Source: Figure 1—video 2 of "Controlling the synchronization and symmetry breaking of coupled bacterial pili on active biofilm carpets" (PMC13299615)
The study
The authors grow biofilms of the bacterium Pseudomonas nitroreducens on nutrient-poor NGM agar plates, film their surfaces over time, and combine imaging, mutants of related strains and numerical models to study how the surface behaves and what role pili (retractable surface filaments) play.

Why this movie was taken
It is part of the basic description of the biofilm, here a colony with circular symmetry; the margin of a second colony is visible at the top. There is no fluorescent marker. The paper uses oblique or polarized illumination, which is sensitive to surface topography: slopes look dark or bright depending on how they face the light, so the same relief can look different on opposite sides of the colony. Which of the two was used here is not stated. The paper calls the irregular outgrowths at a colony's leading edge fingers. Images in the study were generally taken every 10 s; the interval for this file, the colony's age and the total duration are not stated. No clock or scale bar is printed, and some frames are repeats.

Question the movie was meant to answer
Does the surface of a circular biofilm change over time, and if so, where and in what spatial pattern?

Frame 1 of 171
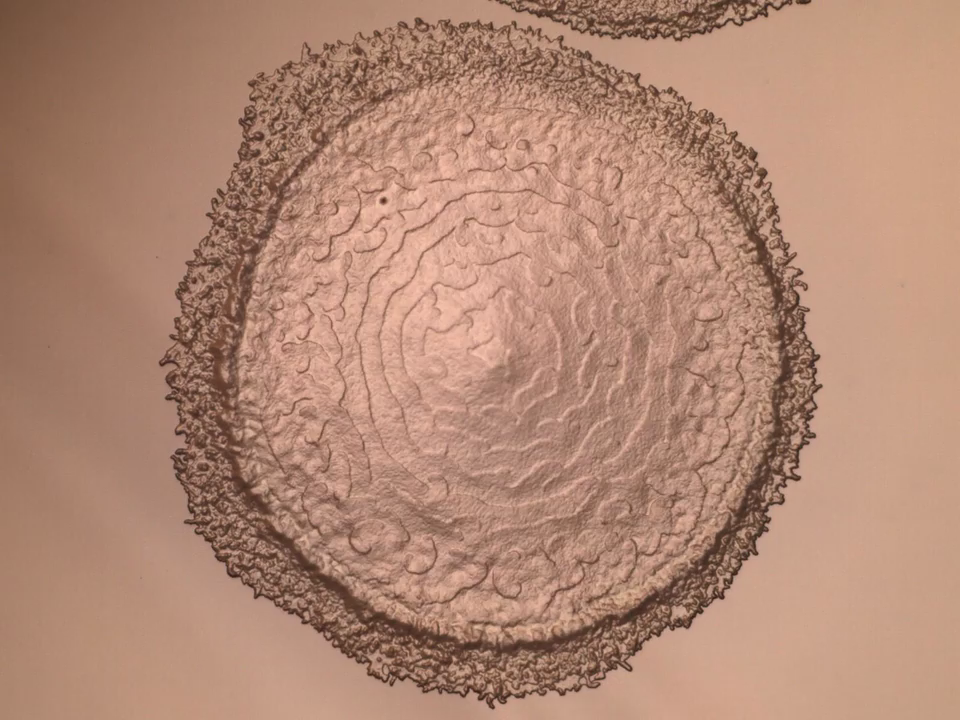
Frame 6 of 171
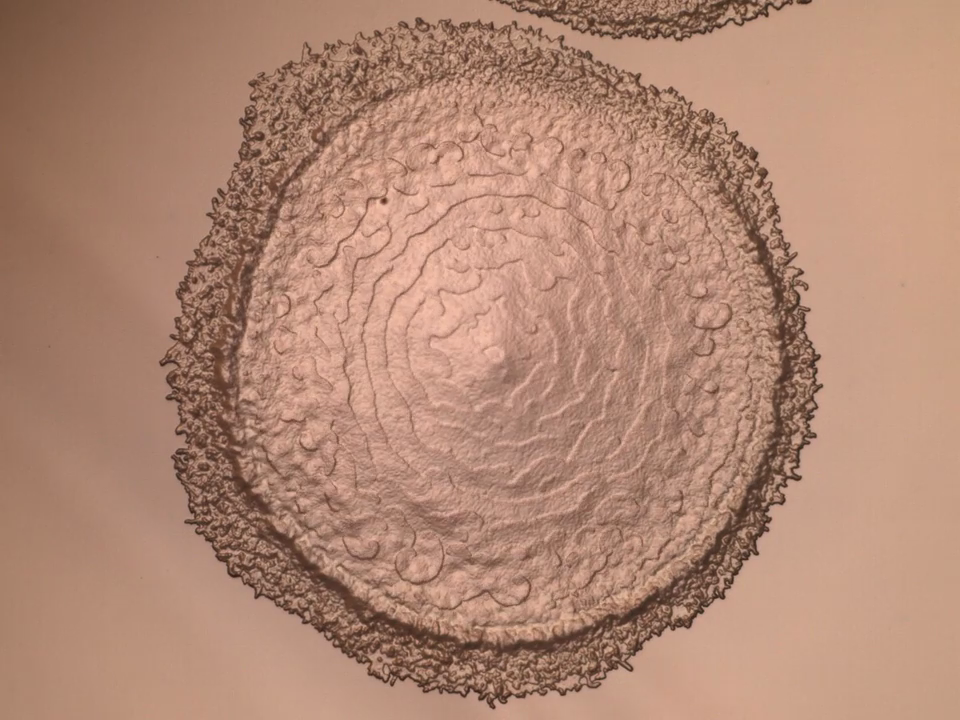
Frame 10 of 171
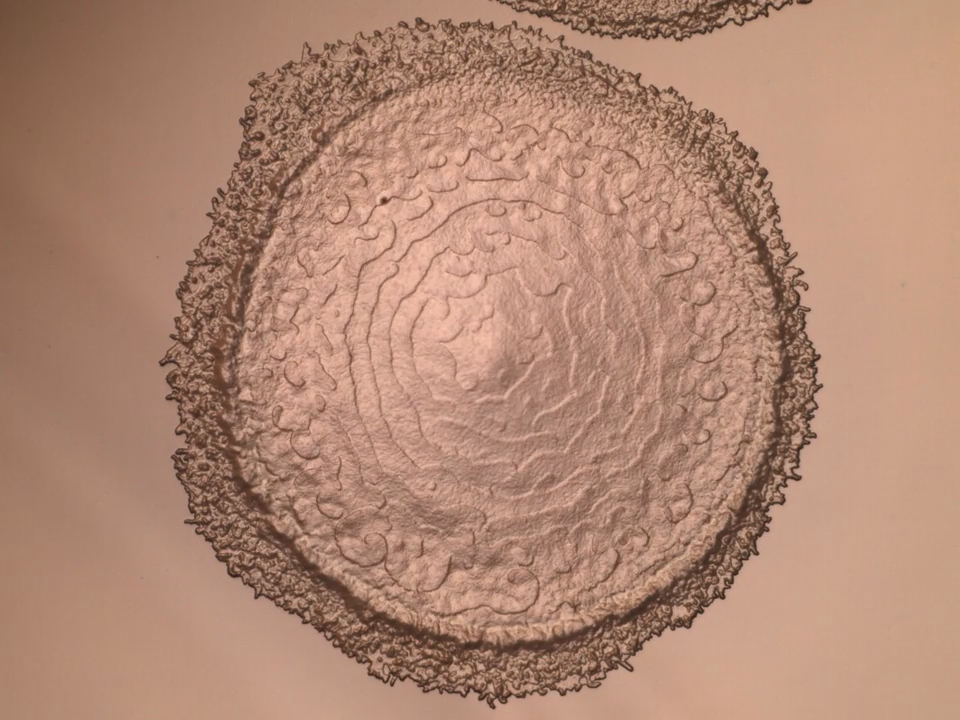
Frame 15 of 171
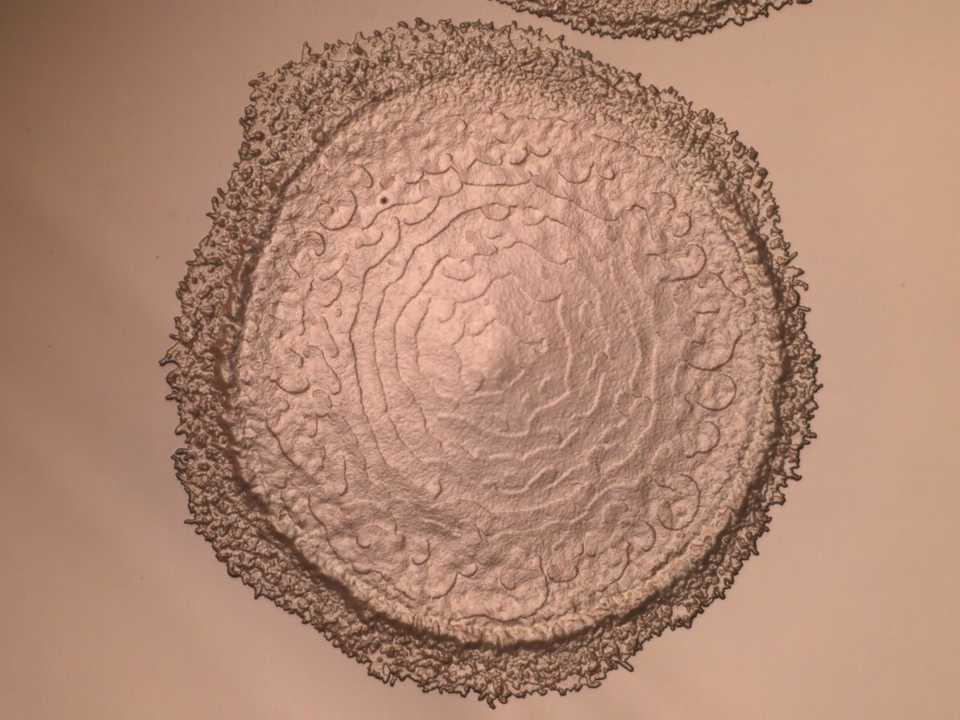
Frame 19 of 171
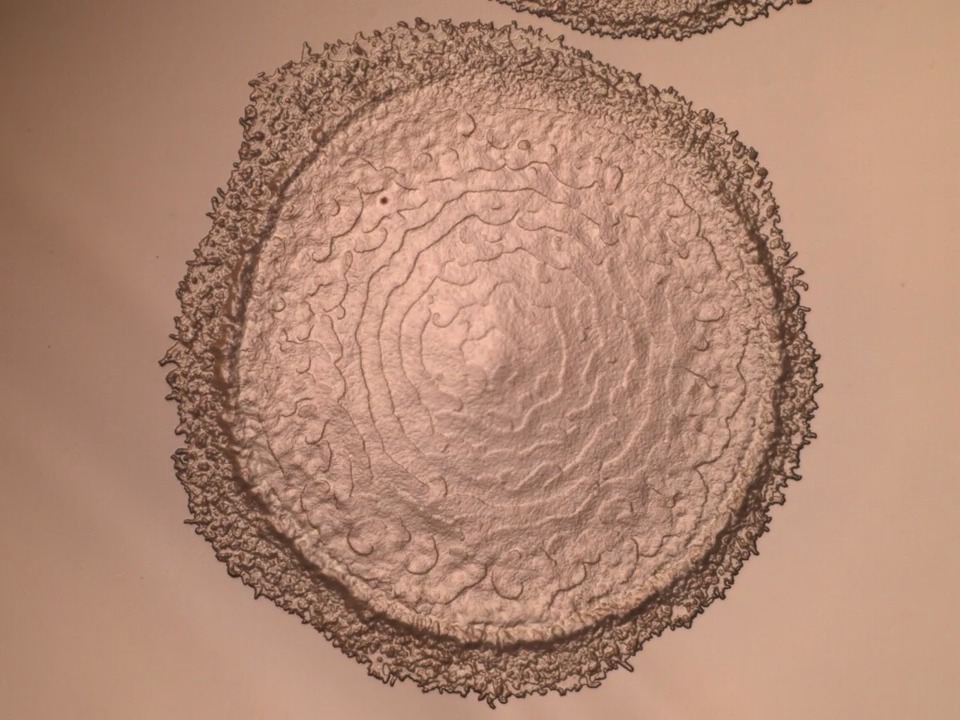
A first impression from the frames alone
The outward side stays locked to the belt while the inward side keeps winding up. Seen in the kymograph: the outward arm keeps nearly the same shape in every cycle, but the inward lines become shallower and more crowded late in the movie. The notes measured 12 images per cycle in the belt and about 16 at the apex, with more lines along the radius at the end. Established: oscillators with different local rates and weak coupling accumulate phase differences and give phase waves that slow with time, whereas a triggered front has a speed set by the medium. Inference: two regimes share one surface, an entrained outer zone and an unlocked interior. The belt need not be pushing the interior at all.

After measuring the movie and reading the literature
Inner waves crowd together; edge waves get lost
In this one bacterial colony the centre beats a third slower than a ring near the rim and does not clearly catch up, so the waves between them pack closer, while on the outer side of the ring most surplus waves are lost at the rim.

The deciding test, a cut between belt and interior, does not exist in these files, so what drives the inner waves stays open. What is seen is firm for one colony.

The surface beats fastest in a belt inside the rim and fronts leave it both ways. After removing repeated frames, 114 images remain, with under one pixel of drift. The beat takes 12 images in the belt and lengthens smoothly to 16 at the apex, in all four sectors. Waves between them rise from 6.9 to 8.3; 95% of 360 rays gain waves. The median gain, 1.48, is close to the difference in beats, 1.54, but only 62% of rays match within half a wave. Losses and gains inside nearly cancel. The apex/belt period ratio stays at 1.33-1.34, with a drop of about 1% at middle radii. Steady one-to-one driving by the belt is therefore ruled out; very slow convergence is not.

The outward arm does look constant, but not because the whole outer side is locked. Past r 260 the beat is about 15 images, and 86% of rays break the match, losing 1.44 waves on average. Kymographs show fronts merging or ending there. The belt is not one locked ring either: its sectors differ by 6%.

My preferred explanation, about 65%, is local beat rates that vary with radius and coupling too weak to entrain the centre: mismatch is stored as tightening waves inside and discharged at the steep outer edge. This is inference. Growth of wave number at the frequency difference is wave conservation, and belt-triggered fronts in a steadily slowing medium would show it too. The implied start of winding also differs between radii. All radii slow together by 5-8%, which could be ageing, temperature or camera timing.

In the one other experimental movie measured, video 1, waves crowd (14.5 to 20.0 per row), but only 19% of rows are slip-free and its outer strip loses spacing instead of staying constant. The authors' simulation crowds while its interior periods fall, which the real colony does not clearly show.

The paper plots period against radius for this colony and attributes direction to an age-related frequency gradient. I did not find wave count over time or rim loss in it. Waves ending at frequency steps are known from the intestine (PMC7494877), and winding of weakly coupled oscillators is established theory: a new case of a known kind.

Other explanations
1) Belt-triggered fronts in a medium whose conduction steadily slows: about 25-30%. Same wave conservation; needs the transit delay to grow by a third of elapsed time. Not excluded. 2) Stationary one-to-one driving of the interior by the belt: rejected, periods differ by 33%. 3) Entrained outer zone as a whole: not supported; rim period about 15, slips in 86% of rays, belt sectors differ by 6%. Local entrainment by spirals remains possible. 4) Artefact: drift under 1 px and repeats removed; a camera clock cannot make period vary with radius. It, or temperature, could cause the common 5-8% slowing. 5) Slow approach to entrainment, as in the simulation where periods fall (14.0 to 11.2 at its slow edge): a roughly 1% fall in ratio at mid radii leaves slow convergence open.

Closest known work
PMC13299615 (opened; source): same colony and period-radius curve, direction set by frequency gradient; no time evolution of wave number and no rim loss in what I read. PMC7494877 (opened, selected passages): intestinal pacemaker oscillators on a frequency gradient, with plateaux, steps and waves ending as dislocations; same kind of wave loss as at the rim, different organism, and stationary plateaux rather than a winding interior. Left as new: measured winding inside and loss outside in a pili-driven colony. Abstract openings only: PMC4740389, PMC4199486, PMC11165719. Liu 2024a (pili-driven spiral waves), cited by the source, was not found. Winding of weakly coupled oscillators is established theory; eight... searches gave no direct report (seven searches, so absence is weak evidence).

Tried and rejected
Half-movie autocorrelation sometimes picked the second harmonic (about 22 images) in the belt; replaced by event intervals. Hilbert frequency in the last window overstates slowing (edge effect), not used for slowing. dk/dt = df/dr was dropped as proof of uncoupled oscillators because it is kinematic. 'Slip-free interior' was narrowed to 'few net slips'. One entrained belt: not supported, sectors differ. A single winding start time: not supported at r 30-45 or 210. Slip counter control: the same count that is near zero net inside finds the rim losses visible in kymographs.

